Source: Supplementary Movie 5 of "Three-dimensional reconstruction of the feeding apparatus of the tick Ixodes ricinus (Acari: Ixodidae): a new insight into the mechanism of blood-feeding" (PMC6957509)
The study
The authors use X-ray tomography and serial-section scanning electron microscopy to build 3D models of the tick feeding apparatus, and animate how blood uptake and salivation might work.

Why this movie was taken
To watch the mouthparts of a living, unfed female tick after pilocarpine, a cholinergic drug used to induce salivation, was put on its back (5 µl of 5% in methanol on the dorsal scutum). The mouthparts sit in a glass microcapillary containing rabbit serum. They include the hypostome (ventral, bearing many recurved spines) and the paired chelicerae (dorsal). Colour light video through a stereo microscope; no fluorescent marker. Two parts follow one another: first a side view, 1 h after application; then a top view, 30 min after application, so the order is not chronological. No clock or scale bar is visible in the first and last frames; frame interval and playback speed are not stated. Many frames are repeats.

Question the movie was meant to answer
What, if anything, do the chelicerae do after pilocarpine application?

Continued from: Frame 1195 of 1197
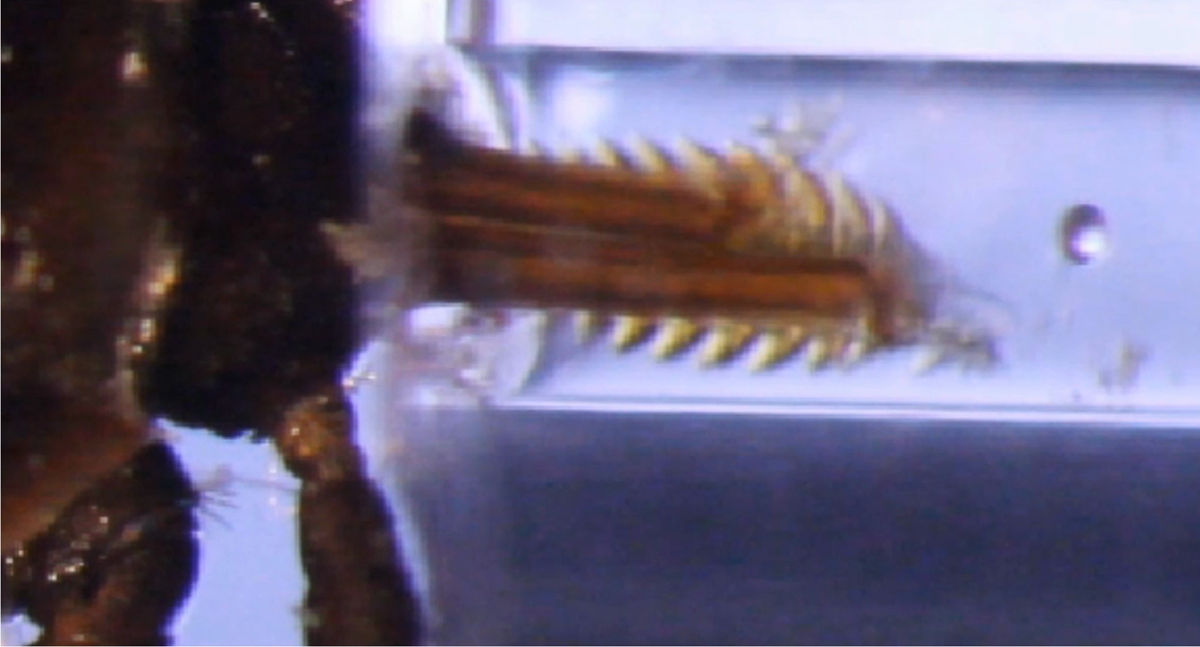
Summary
The tick's feeding shaft pairs a spined hypostome, which anchors in skin, with two sliding chelicerae whose tip digits cut. From other work, muscles retract the shafts and work the digits through tendons, while haemolymph pressure is thought to extend the shafts.

One hour after pilocarpine (side view, frames 1–571), the nearer and farther chelicerae alternated one for one along a still hypostome, with both sometimes far back together, as near frame 291. Successive strokes of the nearer one came about 90–96 frames apart at first and about 120–130 later. The view ends on a held picture, so it does not show the tick stopping.

At 30 minutes (top view, shown second, from frame 609), timing was looser. The right (if unmirrored) stroked about every 75–95 frames. The left varied more, with two short strokes (near frames 845 and 925) and gaps falling from about 70 to about 50 frames, so joint, lagged and opposed strokes all occurred. In both views the advance was fast and the withdrawal slower. Digits swung outward near full reach, stayed spread during withdrawal and folded afterwards, clearest from above. Each side probably has its own motor command from the synganglion. No saliva release was visible. True rates cannot be given because the frame interval is unknown.

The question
After pilocarpine, the chelicerae extend and retract repeatedly, and their digits fold and spread, without any skin to cut. The movie answers clearly what they do. The side view shows alternation (both digit sets at once at frame 245), and the top view shows shared strokes (frame 689), offset shafts (frames 610 and 1195) and exchanges of lead (frames 755, 841 and 1079).

It answers only partly whether pilocarpine causes this. No untreated or methanol-only tick is shown, nor the same tick before dosing, and serum or handling could also stimulate movement. The two times cannot be compared for speed or strength, because playback speed is unknown and the views differ.

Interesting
First, the left-right phase drifts at 30 minutes but alternates regularly in the one-hour clip, both without skin. This could mean two central rhythms whose coupling varies with drug level or time, or simply differs between ticks or recordings. I am confident of the timing, but unsure of the cause. Long recordings of one tick at known speed would test it.

Second, fast advance with folded digits and slow withdrawal with spread digits looks like a grip-and-pull stroke, running without resistance. Confidence is fairly high for the sequence, moderate for its function. Measuring force on a tick gripping a soft gel would test it.

Third, vigorous stroking came without visible saliva flow, and the droplet ahead hardly moved. In Supplementary Movie 6, a partially fed, pilocarpine-treated tick pushes a saliva front steadily along its capillary, and the front pauses for a time while a chelicera still strokes. Cheliceral motion might therefore not by itself drive strong fluid movement. Confidence is low, because no fluid front is in view here and clear saliva in serum could go unseen. Tracer beads in the serum, or dye-labelled saliva, would test it.

